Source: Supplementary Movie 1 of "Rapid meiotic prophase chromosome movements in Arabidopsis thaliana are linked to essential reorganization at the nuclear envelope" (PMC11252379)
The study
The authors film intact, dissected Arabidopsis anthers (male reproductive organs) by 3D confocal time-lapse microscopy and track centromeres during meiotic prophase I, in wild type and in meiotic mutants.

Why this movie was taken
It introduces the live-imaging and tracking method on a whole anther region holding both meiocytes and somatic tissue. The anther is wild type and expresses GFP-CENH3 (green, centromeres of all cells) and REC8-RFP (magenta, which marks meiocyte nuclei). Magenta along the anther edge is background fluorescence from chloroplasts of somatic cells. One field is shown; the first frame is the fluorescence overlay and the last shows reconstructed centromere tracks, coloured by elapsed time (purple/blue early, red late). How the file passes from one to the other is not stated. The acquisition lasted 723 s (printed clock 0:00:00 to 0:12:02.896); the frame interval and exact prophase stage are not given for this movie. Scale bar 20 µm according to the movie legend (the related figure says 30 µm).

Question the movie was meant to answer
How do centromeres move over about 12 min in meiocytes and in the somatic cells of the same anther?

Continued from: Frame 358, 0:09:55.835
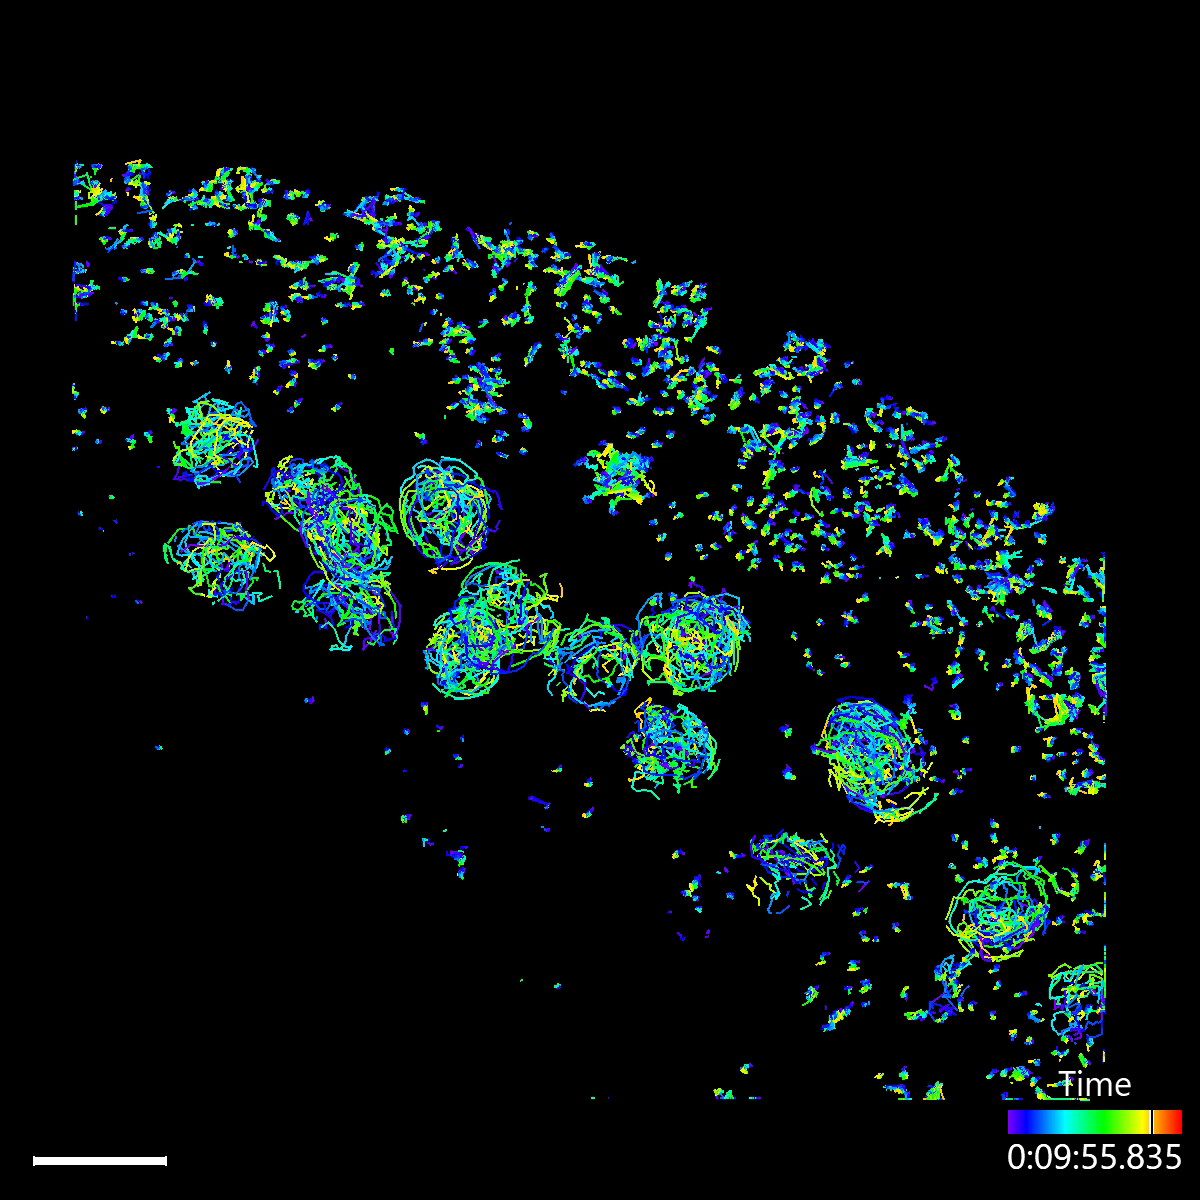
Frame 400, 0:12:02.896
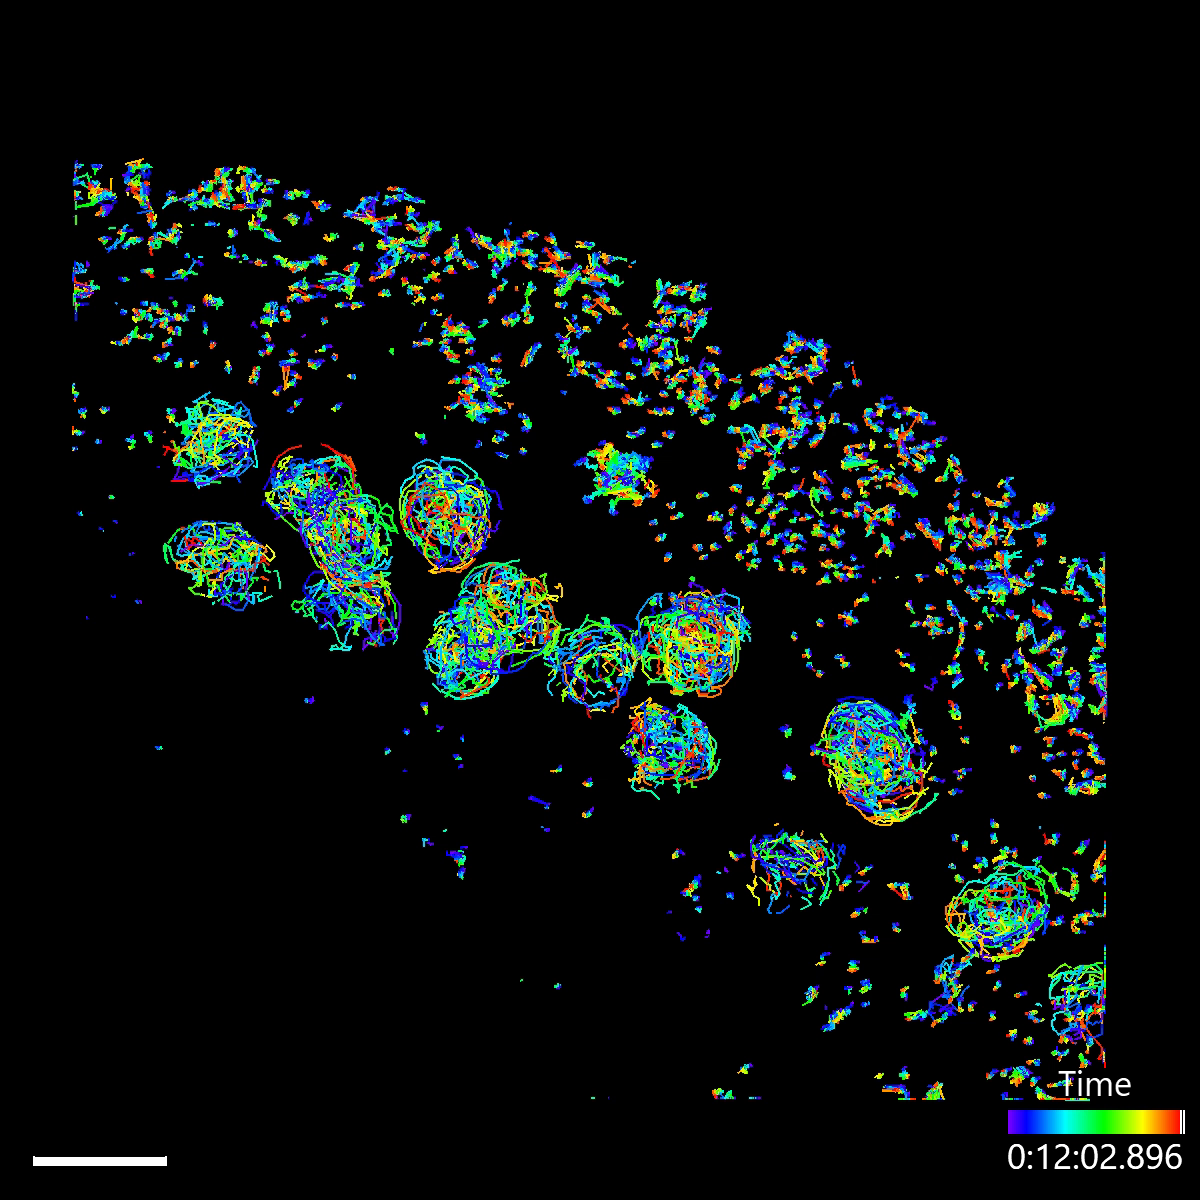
The meiocytes are still driving their centromeres when the recording ends, with no sign of slowing. In the uppermost nucleus of the overlapping stack near the outer end, CENH3 paths climb the inner flank from about 11:20. In the last 20 s they add arcs over the wall-facing rim, each roughly 2.5 or 5 µm long (10 or 20 µm bar; about 0.13 or 0.25 µm/s), within the range of early runs. These arcs lie slightly outside the old outline, so the nucleus may have shifted or bulged, or that edge was not sampled before. The foci along this rim are very faint in the overlay of the same seconds, so linking errors are also possible.

The rounded nucleus beside it gains curved paths across its centre. In a flattened view, centromeres circling the envelope's upper or lower face would look like this, so paths across the middle need not mean they leave the envelope, as I had implied. The lowest nucleus of the stack adds fewer paths than its neighbours, through real quiet or lost tracking.

Most somatic centromeres end with local ticks after 12 min, whereas meiocyte centromeres collectively cover their nuclei. Long-range stirring is therefore largely a meiocyte behaviour here; its force source remains inferred.

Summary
Meiocytes in this wild-type anther stir their chromosomes throughout the 12 min recording, while the surrounding somatic cells mostly hold theirs in place. REC8-RFP identifies the meiocytes at 0:00. By 1:35 their CENH3 foci have changed places inside nuclei that barely shift. Bright clusters then move along the nuclear edge (5:30–6:07), reverse, break up and gather again (to 12:00). REC8 and CENH3 fade gradually, probably through bleaching.

The track section replays the same interval. Runs of up to half a nuclear width appear within 6–21 s, at roughly 0.2–0.4 µm/s if the bar is 20 µm and half that if it is 10 µm. Nested arcs by 1:25 suggest partial nuclear rolling, but paths later cross, so individual movement probably contributes. From about 4:53 the paths mostly retrace rounded cages, as expected if the envelope confines them. New paths still appear at 12:03.

In mammals, SUN-domain proteins link chromosome ends through the envelope to dynein (PMC10071310), and Arabidopsis lacking SUN1 and SUN2 has synapsis and recombination defects (cited in PMC6279386). The motion probably helps homologues meet. This movie shows neither the force source nor pairing.

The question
Meiocyte centromeres travel far, turn back and together cover most of their nuclear outlines in 12 min. Most somatic centromeres jiggle locally, leaving ticks mostly under a quarter to a third of a meiocyte nucleus across. Over the first 3 min, foci in meiocytes shift about four to five times farther per 4.5 s than foci in the wall. The movie answers this qualitative contrast clearly. The overlays at 0:00 and 6:07 show meiocyte foci rearranged beside largely unchanged somatic groups; the tracks at 0:06, 2:55 and 12:03 show the difference developing. Shared tissue drift cannot explain it.

Speed and range are answered only partly. The scale is uncertain: this movie's legend says 20 µm and the figure 30 µm, but the close-up of the same recording, with its 2 µm bar, implies about 10 µm. The view is also flattened, CENH3 dims and some tracks may link different foci. One anther, with no exact stage or mutant here, cannot establish variation, mechanism or function.

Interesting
First, foci in some meiocytes sweep together, with opposite flanks moving oppositely (0:12–1:25). This could mean that envelope forces roll the whole nucleus; nuclear rotations are reported in live maize meiocytes (cited in PMC4093829). I am moderately confident; labelling the envelope and nucleolus and subtracting fitted 3D rotation would separate rolling from individual pulling.

Second, bright CENH3 patches disperse and gather again, notably beside the side wall by about 11:20. Centromere associations may be temporary, perhaps letting chromosomes sample partners. My confidence is low to moderate, because overlap in depth looks similar. Fast 3D imaging with chromosome-specific tags, in staged wild-type and pairing mutants, would test this.

Third, a nucleus lacking distinct REC8, between wall and meiocytes, has unusually fine, dim foci (6:07) and builds a ragged cluster of tracks wider than typical somatic ticks. It could be a somatic cell, perhaps tapetal, with more mobile centromeres. My confidence is low, since crowded, weak foci invite false links. A tapetal marker, brighter imaging and manual track checks would decide.

